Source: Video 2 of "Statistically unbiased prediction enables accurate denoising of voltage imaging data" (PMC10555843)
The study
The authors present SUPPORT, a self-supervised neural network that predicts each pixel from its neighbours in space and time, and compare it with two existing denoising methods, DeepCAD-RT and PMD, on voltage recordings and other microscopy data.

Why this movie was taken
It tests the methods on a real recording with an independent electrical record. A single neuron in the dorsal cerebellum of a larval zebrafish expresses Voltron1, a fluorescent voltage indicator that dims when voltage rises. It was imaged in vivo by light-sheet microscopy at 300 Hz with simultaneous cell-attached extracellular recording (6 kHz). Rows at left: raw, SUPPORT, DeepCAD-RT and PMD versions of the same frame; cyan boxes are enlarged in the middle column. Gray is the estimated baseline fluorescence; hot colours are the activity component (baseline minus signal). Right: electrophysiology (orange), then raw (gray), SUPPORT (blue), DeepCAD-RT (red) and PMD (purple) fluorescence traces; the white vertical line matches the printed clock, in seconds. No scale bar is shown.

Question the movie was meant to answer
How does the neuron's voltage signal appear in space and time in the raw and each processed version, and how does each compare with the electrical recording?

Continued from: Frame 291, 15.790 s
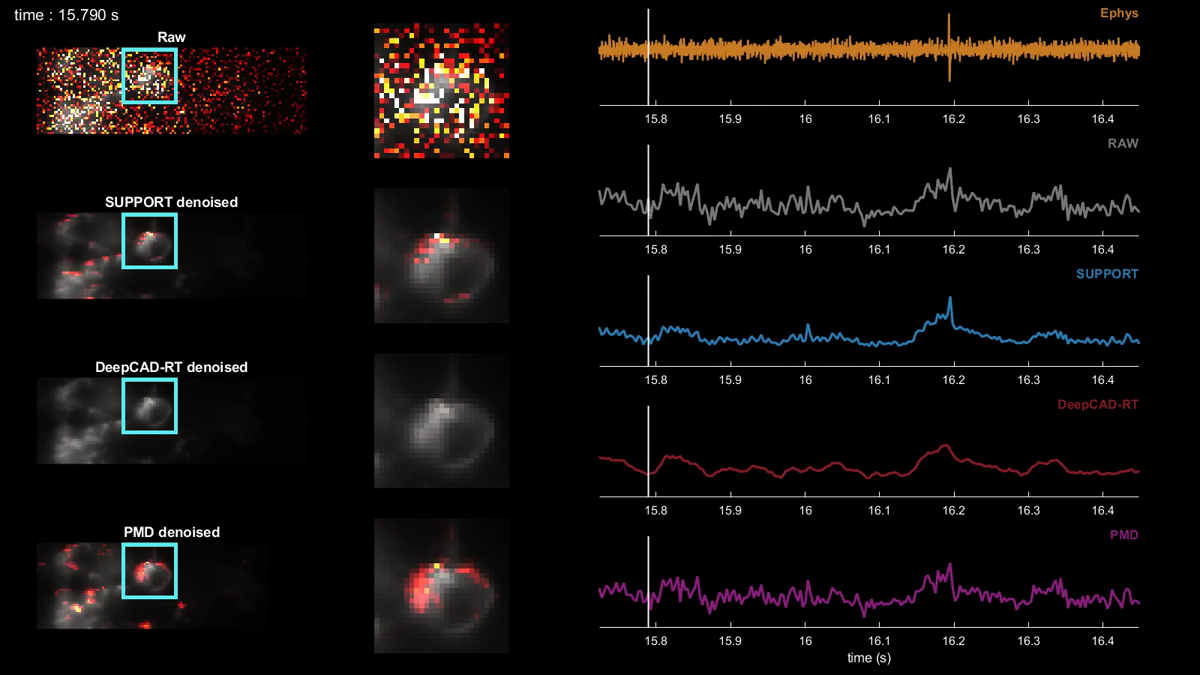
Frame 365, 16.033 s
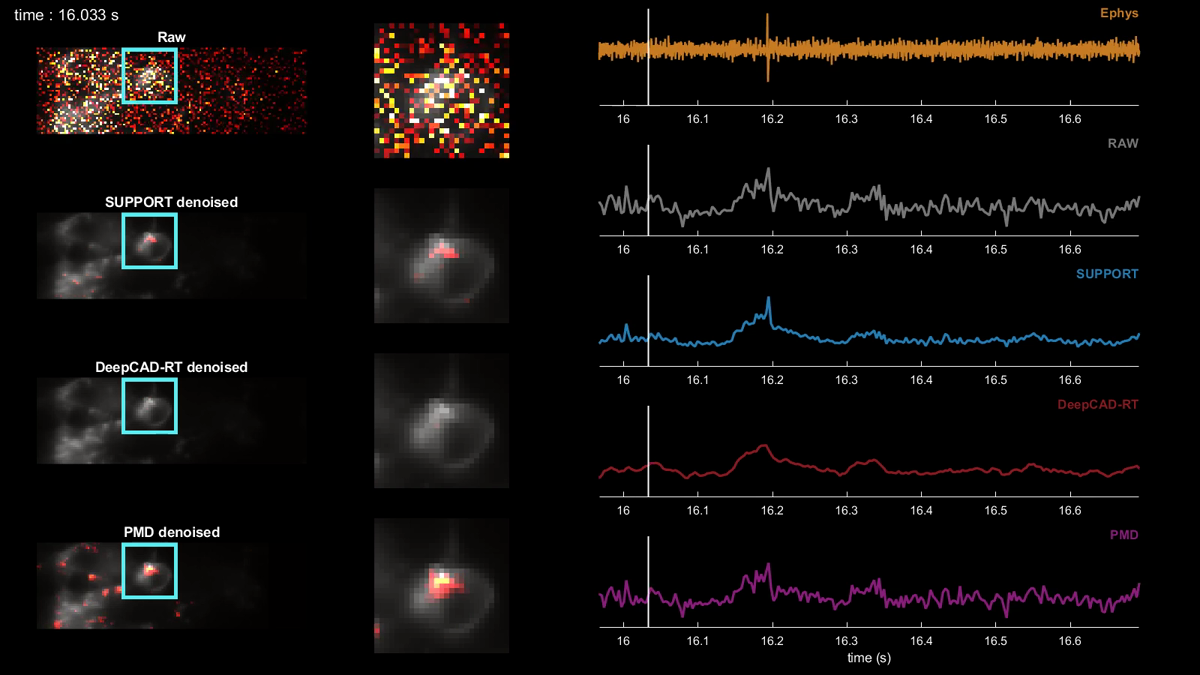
The neuron stays below threshold, passing through a weak depolarization lasting roughly 80 ms, a brief transient and another small swell. SUPPORT's trace rises after 15.79 s, holds a crest to about 15.86 s and falls back. This crest again nearly reaches the level from which the second spike rose, yet the electrode is silent, so synaptic drive or a slow intrinsic current brings the cell close to firing without triggering regenerative sodium-channel opening.

Near 16.005 s a narrow peak appears in the SUPPORT and raw traces without an electrical spike. It rises from near baseline and lasts one or two samples, and its jump is only a third to a half of the fast part of the first two spikes, so a full somatic spike is unlikely. SUPPORT and PMD briefly light the flank at 16.007 s, PMD with part of the far rim, but similar flickers occur at rest. The peak might be a fast synaptic potential or a spikelet conducted from another compartment, but motion or noise is possible; DeepCAD-RT has no matching peak.

The cell is on the small swell at 16.033 s, with SUPPORT and PMD marking mainly the top of the soma. That patch was also strong near baseline at 15.954 s, so it appears unrelated to whole-cell voltage.

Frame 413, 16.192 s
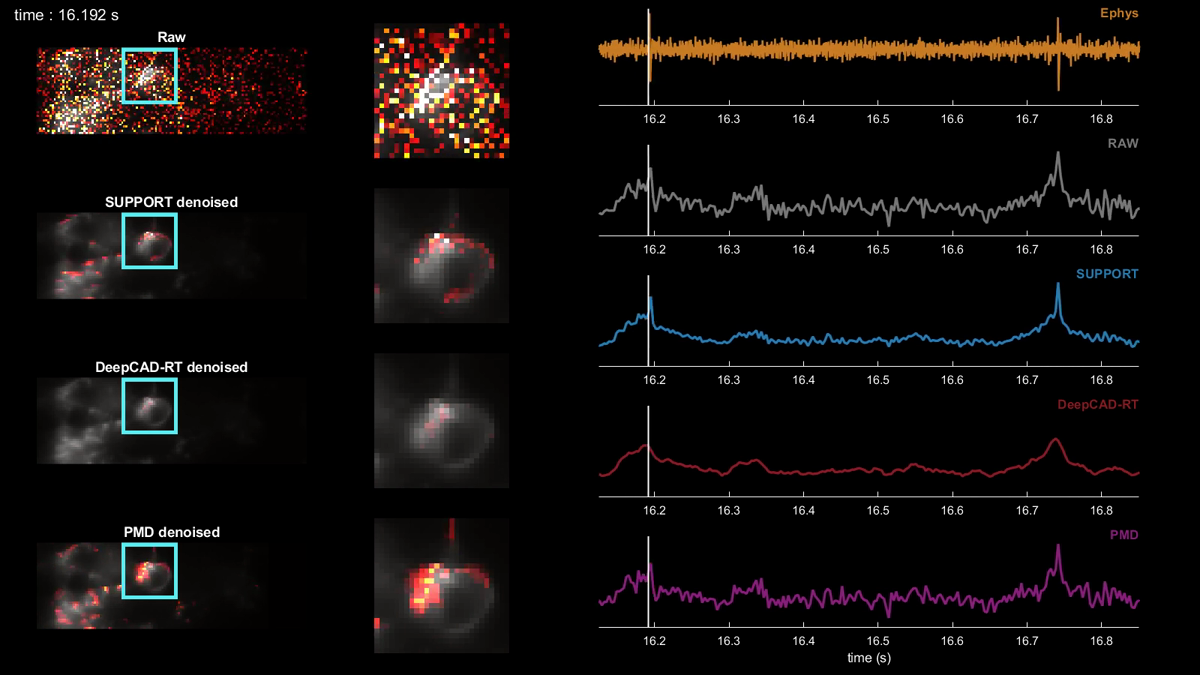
The neuron rests, then climbs to threshold and begins its third electrically confirmed spike in this stretch, about 0.69 s after the second. SUPPORT's trace stays low from about 16.06 to 16.13 s, then rises in uneven steps for some 55 ms, higher than before either earlier spike. Such steps fit successive synaptic inputs summing, though noise could roughen the ramp. The electrode registers the spike essentially at 16.192 s, while the optical peak lies just ahead, so this map catches the late ramp or the spike's foot.

The maps show the climb only in part. SUPPORT marks little beyond the top of the soma at 16.172 s, reaches the flank and lower rim at 16.185 s, and at 16.192 s follows much of the upper rim and part of the lower rim. The last pattern fits the fast onset of a spike, but similar rims appear at rest, so the earlier spread cannot be read as voltage moving across the cell. PMD also marks the process, as it often does between spikes. DeepCAD-RT keeps the ramp but not the sharp spike.

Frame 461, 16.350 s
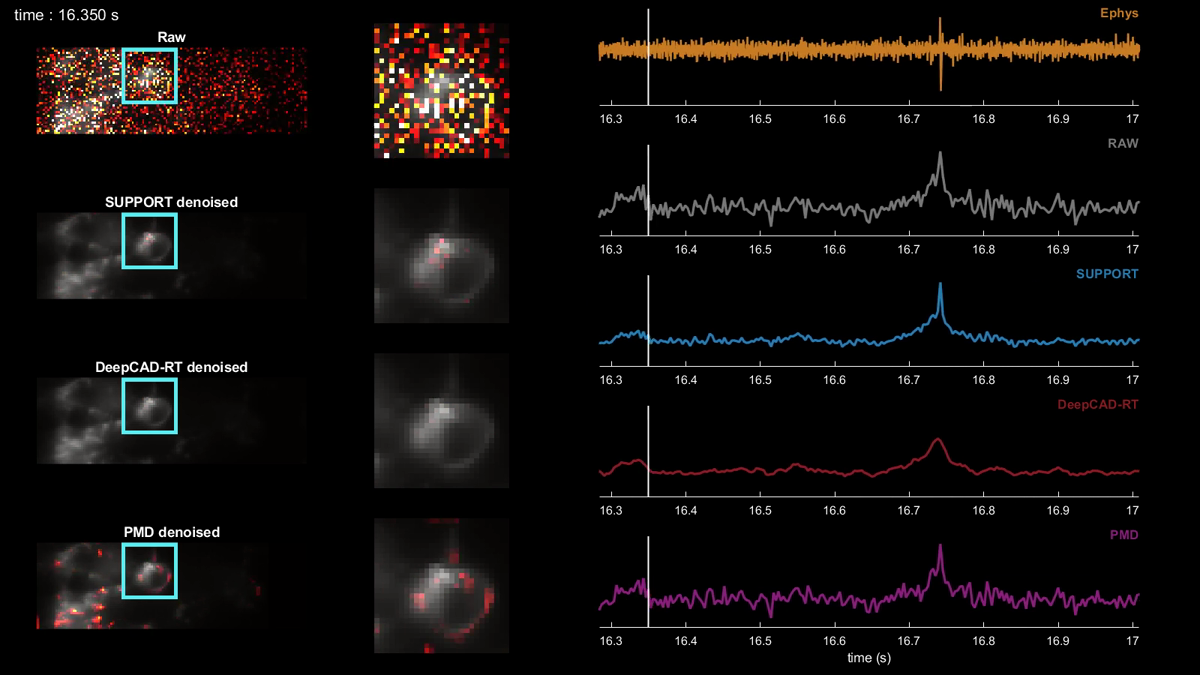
The neuron completes its third spike, repolarizes in two phases, and makes a weak subthreshold swell without firing again. SUPPORT's trace peaks one or two samples after 16.192 s, falls within a few milliseconds to below the level from which the spike rose, then sinks over about 75 ms to a trough near 16.27 s. Potassium-channel opening and sodium-channel inactivation probably drive the fast phase, while synaptic drive or a slow inward current fades during the tail.

The electrode's spike is about as large as the one ahead at 16.74 s, but the optical peak is smaller. Sampling every 3.3 ms could catch a brief spike off its peak, so this need not mean a weaker spike.

From about 16.28 to 16.35 s the membrane probably rises and falls slightly again; raw and DeepCAD-RT share the hump. The maps remain poor voltage gauges even in the larger tail: SUPPORT marks only the top at 16.218 s but also the flank at 16.244 s, when the trace is lower.

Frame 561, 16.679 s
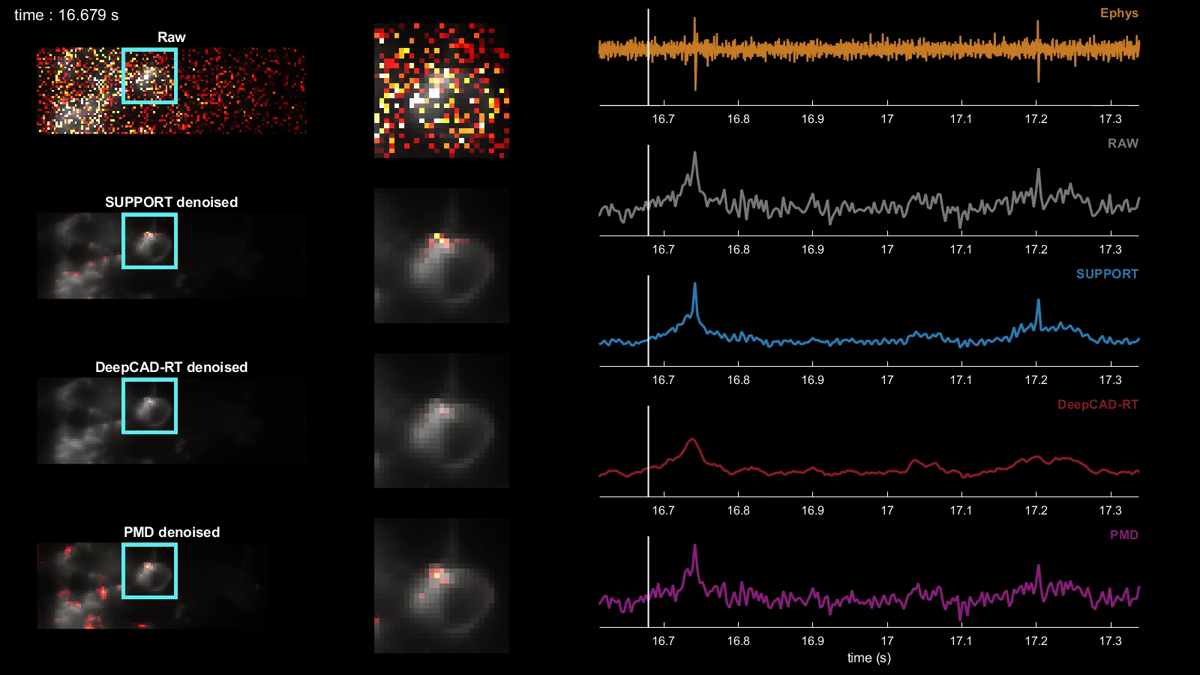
The neuron rests for about 300 ms, then begins the slow depolarization that leads to its next spike. SUPPORT's trace stays low from 16.35 s except for a small swell near 16.55 s, which DeepCAD-RT shares, and the electrode is silent. Synaptic drive or a slow intrinsic current is probably too weak to approach threshold. By 16.679 s the trace has just turned upward.

Activity at the top of the soma does not mark the start of this ramp: SUPPORT is nearly blank at 16.514 s, but the patch is present at 16.574 and 16.626 s, while the whole-cell signal falls or stays low. It is stronger at 16.679 s, but the lower rim remains blank, and brightenings of this size recur throughout the rest, so noise on the brightest membrane is the likelier source.

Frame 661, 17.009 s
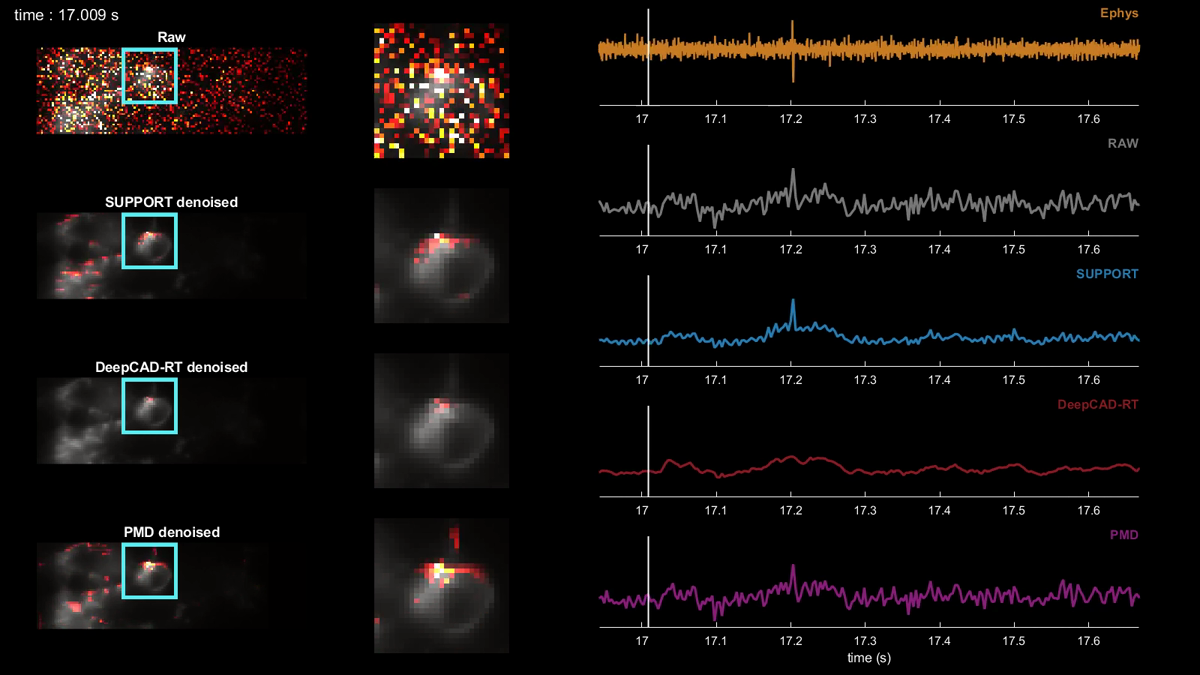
The neuron fires its fourth electrically confirmed spike in this stretch, near 16.74 s, then settles to rest for most of the interval. SUPPORT's trace climbs for about 60 ms, steepening toward threshold, as expected if synaptic drive sums and inward currents begin to amplify it. After the spike it falls within milliseconds to below the level from which the spike rose, then decays until about 16.83 s. This repeats the two-phase repolarization of the third spike, with slow drive probably fading last. At 16.738 and 16.745 s, one sample either side of the optical peak, the maps mark mainly the top of the soma, so any whole-soma activity lasts less than about 7 ms. From 16.83 to 17.009 s the trace stays low, and the electrode is silent.

At 17.009 s the membrane is still near rest. Yet SUPPORT marks more of the upper rim than it did on the steep ramp at 16.732 s, and more than at 17.002 s, only 7 ms earlier. Neighbouring patches appear in the same frame, which favours a frame-wide fluctuation or noise over local depolarization. PMD also marks the process here and at 16.785 s, so that signal does not by itself show depolarization spreading into it.

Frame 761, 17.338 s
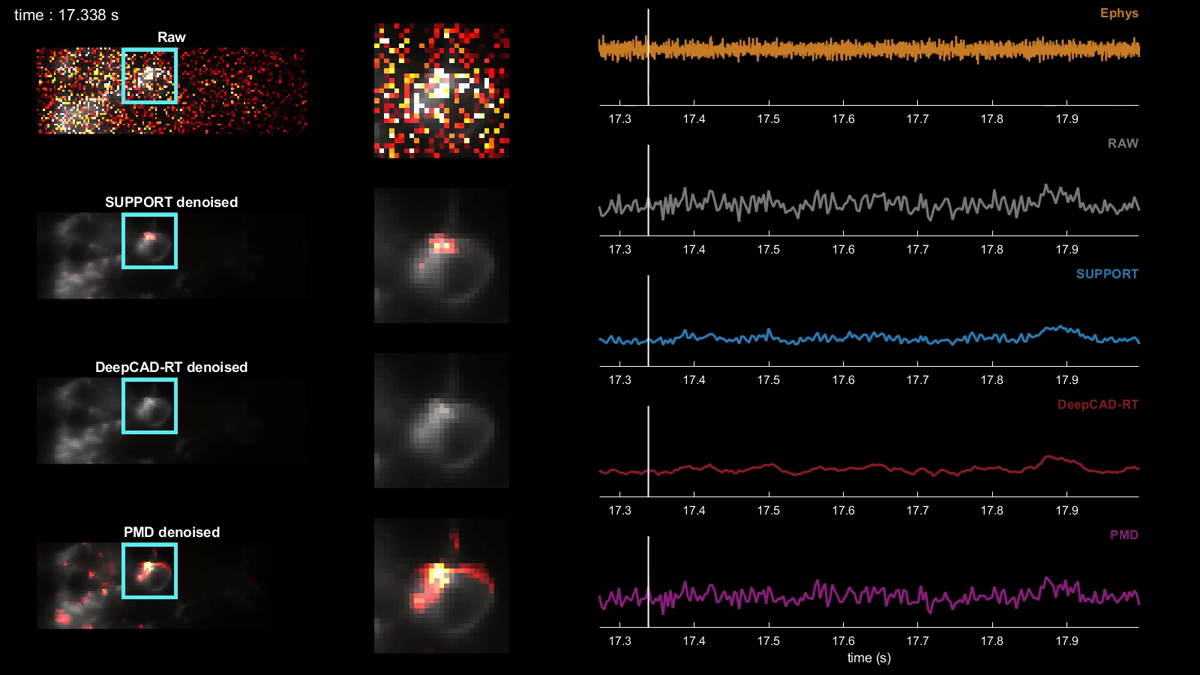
The neuron makes one small swell that fails, then reaches threshold and fires its fifth electrically confirmed spike in this stretch, near 17.20 s, about 0.46 s after the fourth. SUPPORT's trace sinks to a trough near 17.10 s, climbs from about 17.14 s and jumps sharply as the electrode registers the spike. The spike rises from a low level, much like the second.

The fast part collapses within milliseconds, but the membrane stays near its pre-spike level until about 17.25 s and reaches baseline by about 17.28 s. As after the second spike, the slow drive outlasts firing. No second spike rides on this plateau, perhaps because incomplete sodium-channel recovery or lingering potassium current raises threshold. Raw and DeepCAD-RT share the slow hump, but DeepCAD-RT loses the spike.

At 17.338 s the cell is near rest, yet PMD marks the flank, upper rim and process more strongly than at 17.233 s on the plateau. The pattern was almost absent at 17.332 s, so it lasts only a frame or two. Its recurrence at baseline favours structured residual noise over dendritic depolarization.

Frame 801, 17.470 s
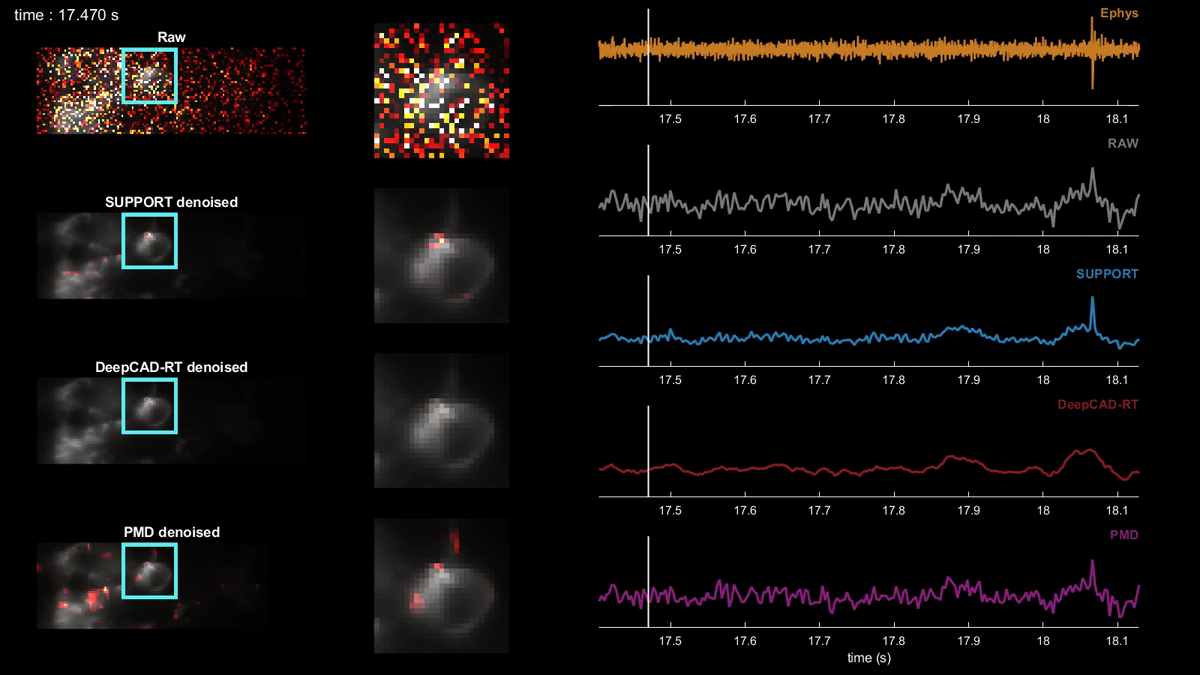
The neuron stays near rest and does not fire. The electrode is silent, and SUPPORT's trace remains low apart from a slight rise around 17.38 to 17.42 s that DeepCAD-RT shares. Weak synaptic drive could cause it, but it barely exceeds the surrounding ripple. Input is probably too weak to bring the membrane near threshold.

The maps keep changing while the voltage hardly does. SUPPORT's top patch nearly clears at 17.364 and 17.430 s but returns by 17.444 s. PMD's signal moves between different parts of the rim, and by 17.470 s marks the process and flank while leaving most of the rim blank. Such rapid, disjointed changes favour residual noise, although fast tissue vibration remains possible.

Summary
One neuron in the dorsal cerebellum holds a fluctuating membrane voltage and fires single spikes on slow depolarizations. The paper lists it as excitatory (vGlut2a), so it is probably not a Purkinje cell; granule and eurydendroid cells are the glutamatergic cerebellar neurons (PMC3612595), and the movie cannot say which this is. Voltron1 in its membrane reports both slow and fast changes, while the electrode confirms only the spikes. Five spikes pass in view, near 15.10, 15.50, 16.19, 16.74 and 17.20 s, and the last traces show a sixth near 18.07 s that the maps never reach. Each rides on a ramp of tens of milliseconds, probably summed synaptic input or a slow intrinsic current. The fast part rises and collapses within milliseconds, probably through sodium-channel opening, then inactivation and potassium current. Near 15.10 and 15.50 s, activity fills much of the soma and clears within about 7 ms.

Between spikes the cell makes swells without firing, near 15.24, 15.71 and 15.83 s. These come close to or match the level from which the second and fifth spikes rise. Intervals of 0.40, 0.69, 0.55, 0.46 and 0.86 s argue against a strict pacemaker. Patches at the top of the soma flicker from frame to frame independently of whole-cell slow voltage, where the membrane is brightest, and probably reflect noise.

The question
The movie answers partly. In time, every electrical spike in view has a sharp SUPPORT peak, with quiet-period scatter about a third of the raw trace's and no loss of spike height. Raw and PMD traces also keep the spikes, with more noise, and DeepCAD-RT keeps the slow waves but rounds spikes into humps (traces around 15.104, 15.499 and 16.74 s). In space, raw maps are mostly speckle. SUPPORT and PMD show whole-soma activity at 15.104 and 15.499 s, while DeepCAD-RT shows little or none. The other three optical peaks fall between the sampled frames, so their maps were not judged. The SUPPORT and PMD maps follow fast changes but not slow waves: the soma is almost blank at 15.098 s, high on a ramp. The displayed baseline of this cell dims as it slowly depolarizes, while that of neighbouring tissue hardly does, so the maps probably subtract the slow component. The same contrast suggests that the slow waves belong to this cell rather than to the whole field, but the electrode cannot verify them, and no error statistics are shown.

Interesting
1. The neuron's slow depolarization sometimes outlasts its spike (15.50, 17.20 s) and sometimes drops sooner (15.10 s, and the trace after 18.07 s). Variable synaptic drive or potassium current could explain this. I am moderately sure of the difference but not the cause; whole-cell recording with synaptic blockers would separate them.

2. A narrow optical peak near 16.005 s has no electrical spike. Its jump is only a third to a half of the fast part of the first two spikes. It could be a fast synaptic potential or a spikelet from another compartment or coupled cell. Confidence is low, because it happened once and noise or motion remains possible. Whole-cell recording with imaging, repeated with a gap-junction blocker, would test it.

3. Firing does not follow from one fixed level of slow depolarization. Three spikes (15.50, 17.20, 18.07 s) rise from about the height of swells that fail, and three (15.10, 16.19, 16.74 s) from clearly higher. A brief last input missed at 300 Hz, or a threshold that shifts with sodium-channel availability, could explain this. I am fairly sure of the overlap across six spikes, but not of the cause. Faster whole-cell recording, with injected ramps and synaptic blockers, would separate the two.

